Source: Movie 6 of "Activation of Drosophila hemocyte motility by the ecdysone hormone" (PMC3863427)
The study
The authors take hemocytes (blood cells) out of Drosophila larvae and white pre-pupae, culture them ex vivo on collagen IV, and test how the moulting hormone 20-hydroxyecdysone and its receptor EcR relate to their shape and behaviour.

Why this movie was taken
It is a genetic control. Hemocytes from early third-instar (LIII) larvae carry the UAS-EcRB2(F645A) construct, a dominant-negative receptor, but no GAL4 driver to express it. They were incubated with 10% (v/v) ecdysone medium for 3.5 h before filming. Single brightfield panel, no fluorescent marker. One frame every 15 s; the printed clock runs from 00:00 to 20:00 (min:s). Scale bar 25 µm.

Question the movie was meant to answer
How do the shape, cell edges and position of these control hemocytes behave over time after incubation with ecdysone?

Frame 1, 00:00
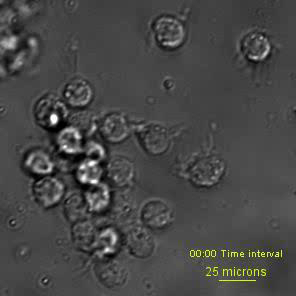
These are larval blood cells, most of them probably plasmatocytes, the macrophage-like cells that make up the great majority of Drosophila hemocytes. In the larva, many plasmatocytes sit attached under the cuticle and others circulate. At the onset of metamorphosis, a pulse of 20-hydroxyecdysone acts through EcR and its partner Ultraspiracle, and hemocytes are known to raise their actin dynamics, motility and phagocytosis, whereas hemocytes expressing dominant-negative EcR stay largely immotile (PMC3812043). Collagen IV gives these cultured cells a basement-membrane-like surface to grip, probably through integrins, so that actin-driven protrusions could pull on it. The order of the paper's films suggests that these are wild-type Oregon-R cells treated with ecdysone rather than the UAS-only control; in either case no dominant-negative receptor should be made, so endogenous EcR should be free to respond. The movie tests whether early LIII cells, 3.5 h into hormone exposure, change shape, edge activity and position.

At the start, most hemocytes are still compact and rounded, with granular, vesicle-filled cytoplasm. Many are gathered in a loose, partly stacked cluster, where some highly refractile cells probably sit above their neighbours. Several cells extend fine processes, most clearly the isolated cell beside the cluster, which has a ragged fringe on one side. These could be exploratory filopodia or retraction fibres left by earlier attachment; a single frame cannot tell them apart, nor show whether any cell is migrating.

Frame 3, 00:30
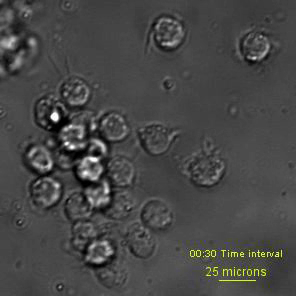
The hemocytes rebuild their edges within seconds while most cell bodies stay put, so actin is probably driving local protrusion and withdrawal without yet moving the cells. The isolated cell above the cluster loses one outward process and shows a new one on its opposite flank, while its neighbour's parallel fibres largely disappear. The cell at the top of the cluster goes from one clear fine process to two. Such turnover on nearly stationary bodies favours dynamic filopodia over static retraction fibres, though a free process could also swing in or out of focus.

The cell just outside the cluster loses the process reaching its neighbour, and its opposite one shortens into a thicker, curved stub. The fringed cell's longest processes also draw in, leaving an irregular, ruffled edge.

One refractile cell low in the cluster shifts about 8 µm toward the side where fine processes had shown. It probably lies loosely on its neighbours, so it may be pulled, or simply roll; this is not yet evidence of crawling.

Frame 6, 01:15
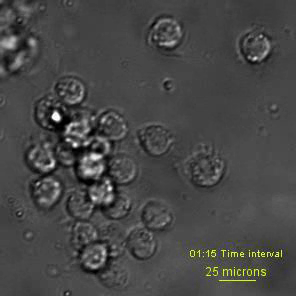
Withdrawal outpaces extension over these 45 s, and several hemocytes round up, probably because cortical actomyosin tension reels in protrusions that have not anchored firmly on the collagen IV. The cell just outside the cluster draws in its curved stub, about 6 µm long, steadily until its flank is smooth. Two cells lower in the cluster also go from blurred or elongated outlines to crisper, rounder ones, although a small change in height could sharpen an edge too. The fringed cell keeps its ruffled side, but its tallest process becomes shorter and blunter.

The topmost cluster cell loses both fine processes while its body drifts about 3 µm sideways. Traction through those processes could contribute, but a loosely attached cell could also roll. The low refractile cell shifts another 4 µm or so, mostly in the first 15 s, then holds its place with short spikes on its flanks, perhaps gripping its neighbours. No cell yet shows sustained, directed crawling.

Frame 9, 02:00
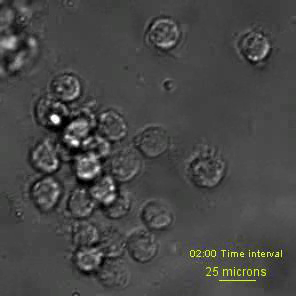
The hemocytes now make small body movements along with edge turnover, but they still do not disperse. The topmost cluster cell keeps drifting the same way, another 3–4 µm in small, even steps, with no obvious leading process. That persistence makes a random roll less likely, though slow traction and gentle pulling by neighbours both remain possible.

The low refractile cell shifts a further 4 µm or so. Its spikes trail on the side it is leaving and then mostly disappear, so they look more like tethers to its neighbour than a driving front. A cell on the cluster's outer flank becomes pointed and moves about 2–3 µm inward, suggesting tension across cell contacts.

The net rounding up has not continued everywhere. A ruffled edge emerges beside the upper refractile cells, and the fringed cell replaces its blunt process with several shorter spikes. The cell just outside the cluster and its nearest cluster neighbour move closer and look fainter, perhaps by flattening, though a focus shift could do this too.

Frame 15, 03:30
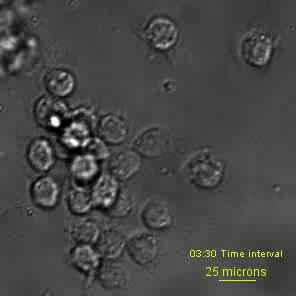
The hemocytes swing back toward extension, and some now appear to spread rather than only probe. The cell just outside the cluster changes from a round body to a faint, angular one with tapered corners, which supports the earlier suggestion of flattening. A cell wedged between the refractile ones pushes out a smooth, fan-shaped sheet, probably an actin-branched lamella gripping the collagen IV or a neighbour. The isolated cell above the cluster regains fine processes on two sides, and the low refractile cell puts out a thick process away from the cluster. Several of these changes become clear together around 03:00, so a slight focus shift may exaggerate them.

The pointed outer-flank cell loses its tip by about 02:45, becomes a smooth oval and settles 3–4 µm outward. This reversal fits release of a tensed contact. The topmost cell drifts another 5–6 µm the same way, still without a clear leading edge, while most other bodies hold their places.

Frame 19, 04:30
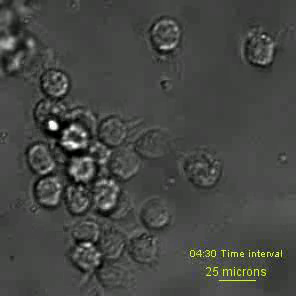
The hemocytes keep exchanging one protrusion type for another, and some spreading now proves temporary. The wedged cell's smooth sheet breaks into a knobby, ruffled edge, probably because poorly anchored actin folds back under membrane and cortical tension. The faint, angular cell outside the cluster holds its shape, which favours real flattening over a brief focus shift.

Its nearest upper neighbour acquires two fine processes about 12 µm long between 03:45 and 04:00, and both persist. That is fast for filopodial growth in other cells, so they may partly have swung into focus. The low refractile cell's thick process becomes forked.

The isolated cell above the cluster loses its side process and shifts about 3 µm away from it, consistent with release of a tether. Two outer-flank cells close the gap between them, and the topmost cell drifts another 3 µm or so. Local rearrangement continues without dispersal.

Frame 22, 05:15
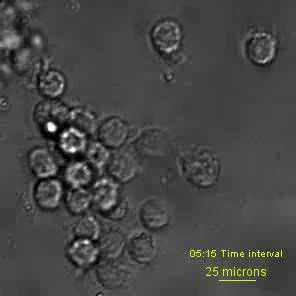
Retraction and repacking now prevail in the cluster: several hemocytes shorten their processes while the refractile cells settle into new positions. The two fine processes noted at 04:30 prove transient, shrinking to a short, looped link beside the faint cell. That cell stays flattened, now with softer corners. The low refractile cell rounds up as its forked process fades, and its body moves about 3 µm away from it, so that process was not leading migration.

Two upper refractile cells shift about 3–4 µm toward the lower, outer flank and the wedged cell becomes rounder, while neighbouring spread cells stay put. Contact tension or sliding of weakly attached cells could explain this.

The isolated cell above the cluster meanwhile reaches out. A curved process extends from its flank and meets a small particle at about 05:00, and the particle, which had moved only a few micrometres in four minutes, now comes about 5 µm closer. Such a directed step at the moment of contact favours capture and pulling by the cell over free diffusion. A stubby link appears by 04:45 between the topmost cell and the adjoining clump, and the cell drifts another 2 µm. Traction through that link is now plausible.

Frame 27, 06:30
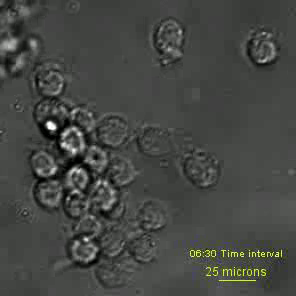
The hemocytes extend again, and the isolated cell above the cluster draws in the particle it touched at 05:00. The particle moves steadily toward the cell, another 10 µm or so, while the lobe facing it broadens; by 06:15–06:30 it sits at the lobe's irregular tip, still visible. Its progress in one direction, after a long wait nearly in place, is what a macrophage-like cell reeling in an adhering target would produce, probably by retracting an actin-rich process. Engulfment is not visible.

The topmost cell turns the side facing the adjoining clump into a thin curved veil by 05:45, and by 06:00 a smooth rim surrounds its upper flank. A branched-actin lamella would explain this, though a focus halo around a raised cell can look similar. Its body moves only 1–2 µm.

A fine link joins the faint cell to the granular outlying cell, clear by 06:00, as a first contact across that gap. The low refractile cell re-extends an outward process from about 06:00, again without following it. The faint cell's upper neighbour broadens slightly and two lower cells look fainter and wider, probably by spreading, though focus could contribute. The cluster still does not disperse.

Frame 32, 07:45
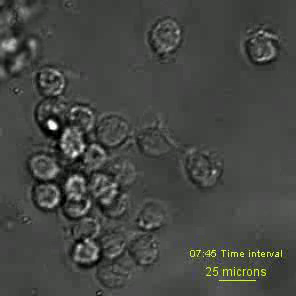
The hemocytes withdraw most of the sheets and processes they had just made, and repack the cluster's middle. The topmost cell loses its smooth rim, so it was not lasting spreading. The isolated cell above the cluster draws in its broad lobe from about 07:00, bringing the particle up against its body, where a small dark-edged stub stays. The cell has therefore probably bound the particle and pulled it in, but the particle remains at the surface and nothing shows that it has been engulfed. The low refractile cell's outward process fades late, once more without being followed.

A middle refractile cell moves about 6 µm onto its lower neighbour until their outlines overlap, while the ruffled cell beside it broadens and shifts about 4 µm the opposite way, uncovering a fainter cell. Contact tension could drive this, or sliding of poorly anchored cells.

The faint flattened cell does the reverse: from about 07:00 it raises fine upright processes, thickens its link to the granular outlying cell, and tapers toward that contact. The tapering suggests an adhesive, tensed bridge, though neither cell moves far.

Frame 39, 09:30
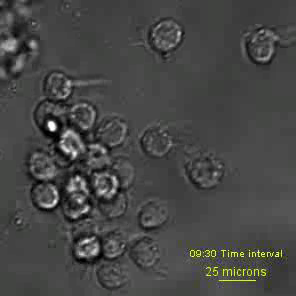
The hemocytes reassign their protrusions, and for the first time a body moves toward its own long process. The topmost cell sends out a straight process, clear by 08:30 and about 25 µm long by 09:30, while its body shifts about 6 µm toward it, away from the adjoining clump. Traction is plausible, but a brief step is not yet sustained migration, and growth this fast may include a process stretching or swinging into focus. The fringed cell also extends a long outward process by 09:00, and the isolated cell above the cluster gains fine ones on a new flank.

The faint cell rounds up but keeps its contact: its upright processes shorten and its thick bridge thins to one or two fine strands, which still run from a bright point on its edge toward the granular outlying cell at 09:30. Its flattening was reversible, while the adhesion at the far end apparently held as the body contracted.

In the cluster, the ruffled cell compacts into a round body, and the low refractile cell moves about 3 µm onto the paler cell above it. The group still does not disperse.

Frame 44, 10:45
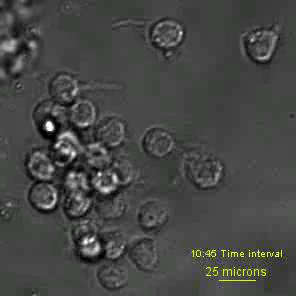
The topmost hemocyte continues toward its long process, so traction is now more likely than a chance roll. Its body advances another 4 µm or so in small steps, while the tip moves about 8 µm outward, mostly by 10:15. An actin-supported process could be gripping ahead as actomyosin tension draws the body up, although this is still a short run.

A process alone does not move a cell. The isolated cell above the cluster shows a curved process about 25 µm long, clear from 10:15, yet its body stays put. Its sudden appearance suggests that it partly swung into focus. The fringed cell reels in its long process by about 10:15 and becomes wedge-shaped with short corners, suggesting tension between attached points.

In the cluster, the upper refractile cell's granular body slides about 5 µm out from under a bright, curved fold, perhaps its own sheet or an overlapping neighbour. A paler cell gains a fine outer fringe, while the low refractile cell climbs slightly farther onto its neighbour.

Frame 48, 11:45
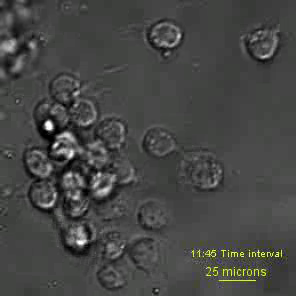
The low refractile hemocyte now moves together with its own protrusion, unlike its earlier processes. A broad process, clear on its outer side by 11:15, redirects toward the round outer-flank cell and appears to bridge to it by 11:45, while the body travels about 9–10 µm that way over the paler cell. Adhesion at the tip and actomyosin pulling probably help, but the body was already shifting before the process became clear, so sliding or rolling could contribute.

The topmost cell's run stalls: its long process fades by 11:15, leaving fine oblique strands and an almost stationary body. That grip was brief at best. The isolated cell's curved process thins too, perhaps by retraction or by leaving focus.

The two outlying cells beside the cluster stay joined by fine strands, and the rounder one keeps a small corner where they leave its edge, as its granular neighbour broadens a frilled edge toward it from 11:15. A persistent adhesion under light tension could explain the corner. Contacts elsewhere form and fail without group dispersal.

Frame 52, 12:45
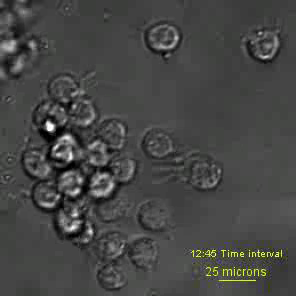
The low refractile hemocyte completes the climb it began along its bridge, and traction now looks more likely than rolling. The bridge to the round outer-flank cell shortens by 12:15 and is no longer distinct by 12:30, while the body advances about 10 µm toward its far end, over the paler cell. The outer-flank cell also shifts 2–3 µm inward, as might be expected if actomyosin shortens a link gripped at both ends. A bright-rimmed body stays behind, probably a neighbour uncovered by the move, though it could be the climber's own trailing lobe.

The granular outlying cell draws in its broad frilled edge by 12:15, then shows several straight, parallel processes up to 25 µm long by 12:45. They reach well beyond the former frill, so they are not simply its retraction fibres; their abrupt appearance suggests that some swung into focus. Its rounder neighbour loses its taper, so that contact apparently relaxed. The topmost cell's strands fan out and shorten without moving its body.

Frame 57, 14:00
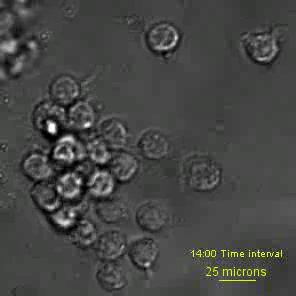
The low refractile hemocyte and the round outer-flank cell now stay mechanically coupled after their bridge has disappeared. The refractile cell shifts another 4 µm or so toward its partner and becomes wedge-shaped, while the outer-flank cell loses its outward process and stretches diagonally toward the contact, clearly from 13:30. Actomyosin tension across an adhesive contact would explain both shapes. The bright-rimmed body left behind is now a separate, rounded unit, so it was probably an uncovered neighbour, not a trailing lobe.

The granular outlying cell's parallel processes splay and fade by 13:30, leaving a thin rim around its near and upper sides. Actin may have switched from bundles to a branched sheet, though defocus could hide remaining processes. Its rounder neighbour moves 2–3 µm away, toward the cluster, where a paler edge cell broadens.

The isolated cell above the cluster extends a process with a knobby tip from about 13:15, without moving. The fringed cell flattens between two corner projections, as expected of a tensed edge. Remodelling continues without dispersal.

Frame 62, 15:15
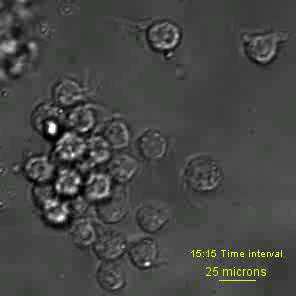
The low refractile hemocyte closes on its coupled partner, so the contact noted at 14:00 was probably being shortened as well as tensed. Between 14:00 and 15:15 the refractile cell moves about 7 µm toward the outer-flank cell and presses against it, and the partner's facing edge gives way by about 3 µm. A dark cleft narrows but still separates their outlines at 15:15, so the two abut rather than clearly overlap. Actomyosin pulling on an adhesive contact fits this, though sliding could help.

The granular outlying cell's thin rim persists and now surrounds most of it, favouring a branched-actin sheet. A paler edge cell widens upward alongside its refractile neighbour. Both are clearest from 15:00, so focus may exaggerate the spreading.

The upper refractile cell's body and curved fold merge into one granular outline, weakly favouring the fold being its own sheet. The isolated cell above the cluster grows fine processes about 25 µm long from 14:30 without moving. The topmost cell shifts about 3 µm back toward its neighbours.

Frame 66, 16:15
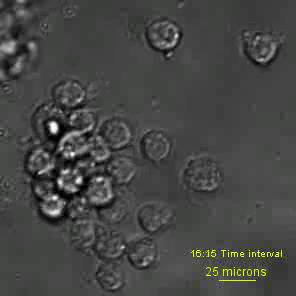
Retraction and rounding prevail at the hemocyte edges, probably because cortical actomyosin tension again outpaces actin protrusion. The isolated cell above the cluster loses its long processes by 15:45 without moving, so they gave it no lasting traction. The fringed cell's corner projections fade, and the angular cell on the cluster's inner edge becomes round, although defocus may hide thin remnants.

The low refractile cell completes its approach. It shifts another 3–4 µm, the dark cleft that separated it from its outer-flank partner disappears by 16:15, and a bright boundary now joins them. Close apposition after steady shortening fits an adhesive contact, and the partner moves slightly ahead of the push, so it is not firmly anchored.

The upper refractile cell flattens under a curved rim that reappears by 15:45 and continues to its upper neighbour's edge. The rim could be its own sheet, held taut at that contact. A neighbouring outer-flank cell moves about 4 µm upward and shows a straight bright strand on its cluster side from 16:00, perhaps a tensed link. The cluster repacks but does not disperse.

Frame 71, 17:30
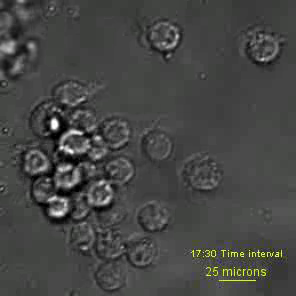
The hemocytes release some of the tension they held across contacts, and the low refractile cell partly reverses its approach. It backs off about 4 µm toward the paler cell, and its outer-flank partner regains a rounder outline. A bright boundary remains between them, so the pull probably relaxed without their adhesion failing.

The neighbouring outer-flank cell loses its straight strand by 16:45, then settles 2–3 µm outward as a compact triangle, consistent with recoil from a lost link. The upper refractile cell's curved rim parts from its upper neighbour and by 17:00 hugs its own oval body, which strengthens the case for the rim being its own edge.

Protrusion resumes elsewhere. The topmost cell elongates and tapers into an outward process from 16:30 with little displacement, suggesting traction but not migration. The isolated cell above the cluster regains fine curved processes by 17:00, also in place, and the fringed cell's frill broadens late. The cluster remains together.

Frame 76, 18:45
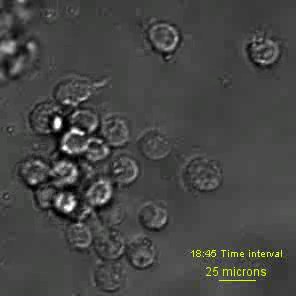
The hemocytes rebuild one lost contact while the coupled pair shifts together. The triangular outer-flank cell moves about 6 µm along the cluster's margin, points a corner at the middle refractile cell by 18:00–18:15, and joins it through a thin link by 18:30. The two nearly abut by 18:45, so a protrusion probably adhered and actomyosin shortened it.

The low refractile cell continues its retreat, about 5 µm more, partly covering the paler cell. Its outer-flank partner trails by about 4 µm, which supports persistent adhesion between them. Beside the upper refractile cell, a small neighbour raises a curved, looped edge from about 18:00, probably a membrane fold or ruffle.

The topmost cell broadens, with a thin veil above it, and its outward process sharpens after 18:15; its body shifts only about 2 µm, so this is spreading more than migration. The two isolated cells instead round up, losing fine processes and frill, though focus may exaggerate their smoother outlines.

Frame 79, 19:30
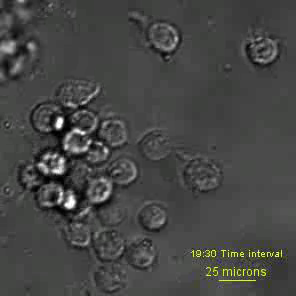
The middle refractile hemocyte now swings alongside the outer-flank cell with which it made contact at 18:30. It shifts only slightly until 19:00, then moves about 10 µm outward and up the margin, with a knobby edge still touching that partner at 19:15, uncovering a paler cell behind it. Their centres end about 17 µm apart, roughly one cell width, so the two abut with little overlap. The partner is displaced 2–3 µm outward, away from the cluster. Shortening of the new adhesion could have drawn the refractile cell up to the partner, but the partner's outward shift also fits simple pushing or sliding.

The coupled pair below reverses roles: the outer-flank partner rounds up and presses about 3 µm inward, while the low refractile cell narrows beside a bright boundary that sharpens from 19:00. Their adhesion persists as tension shifts.

The topmost cell shortens its outward process into a broad, smooth edge with little body movement, perhaps by filling it with cytoplasm. The granular outlying cell and its rounder neighbour regain fine linking strands from 19:00, and the isolated cell above the cluster extends a knobby process about 13 µm long. None of these three travels, and the group still does not disperse.

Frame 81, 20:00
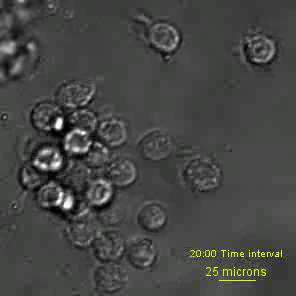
The middle refractile hemocyte keeps moving past its outer-flank partner. It shifts about 3 µm outward and up the cluster's margin, and the partner is displaced another 2 µm or so outward and shrinks to a wedge, as expected of a cell squeezed aside. From 19:45 a faint curved veil lies ahead of the refractile cell; this may be its own sheet, but a halo around a raised cell could look alike, so traction remains a guess. The topmost cell draws in its outward edge by about 3 µm and becomes oval, so that spreading was reversible. The two outlying cells reorganise their linking strands into short parallel ones without moving, and the coupled pair keeps its bright boundary.

Over 20 min, these ecdysone-treated cells have kept active edges, made and lost contacts and repacked locally, with little sustained migration and no dispersal. This fits hemocytes competent to respond to ecdysone, but without an untreated group in the same culture, the hormone's contribution remains unresolved.

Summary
Larval hemocytes on collagen IV balance actin-driven protrusion against cortical actomyosin tension, with adhesion probably deciding whether a protrusion holds; none of these molecules is labelled here. From 00:00 to 20:00 the cells repeatedly extended and withdrew processes, with spells of net rounding (01:15, 05:15, 16:15) and of extension (03:30, 06:30). The processes that could be followed lasted from under a minute to about three minutes, so few became firm anchors. The strands between the two outlying cells, kept from about 06:00 to 11:45, were an exception.

Movement was mostly exchange of position among touching cells. The topmost cell travelled about 16 µm outward by 04:30, extended a long process during its return (clear at 08:30–10:45), and finished near where it began. The low refractile cell made the largest move, just over 30 µm between 10:45 and 15:15, over a paler neighbour and up against an outer-flank partner, then partly retreated while staying coupled. The middle refractile cell swung about 13 µm past another outer-flank cell at 18:45–20:00. The cluster changed its internal packing but never dispersed.

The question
The movie answers the descriptive question clearly, but shows the hormone's role only partly. The order of the paper's films suggests that these are wild-type Oregon-R cells given ecdysone rather than the UAS-only control; both should keep normal EcR. Most cells remained broadly rounded (00:00, 20:00), with brief flattening, wedging or tapering (04:30, 10:45, 15:15). Edges stayed active throughout. Both isolated cells ended within about 2–6 µm of their starting places despite long processes, whereas several cluster members shifted much farther without sustained directed migration.

In the film that the same file order assigns to untreated early LIII cells, ten cells stayed within about 2 µm of their starting places for 10 min, with short processes. In the first 10 min here, outlying cells strayed 4–6 µm and mobile cluster cells 13–21 µm. That difference fits activation by ecdysone, but culture density, stacking and magnification also differ. An earlier study found untreated third-instar hemocytes non-motile apart from turning about an axis by up to 30 µm, and prepupal ones travelling 100–350 µm (PMC3252279), so these cells fall well short of prepupal migration. The first 3.5 h of exposure went unfilmed.

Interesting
1. One cluster cell carries a single, intensely refractile body from 00:00 to 20:00, which ends at the cell's edge, against its neighbour. It could be a prophenoloxidase crystal in a crystal cell (such crystals are known, PMC11236712), phagocytosed material, or a particle wedged between cells. Confidence is low. Test with lozenge or PPO2 markers and heat-induced blackening.

2. A process from the isolated cell meets a nearly stationary particle at about 05:00, and the particle then travels about 15 µm to the cell by 06:30 and stays as a dark-edged stub on its surface to 20:00. This looks like capture and reeling in without visible engulfment. Confidence is moderate for capture, low for uptake. Test with pH-sensitive fluorescent beads and a membrane marker.

3. The largest displacements occur among touching cells, while isolated cells stay nearly in place. Cell–cell pulling or pushing may therefore matter more than traction on collagen. Confidence is moderate; stacked cells may simply be less anchored. Test with labelled actin and myosin, laser cutting of links, myosin or integrin inhibition, and sparse cultures.

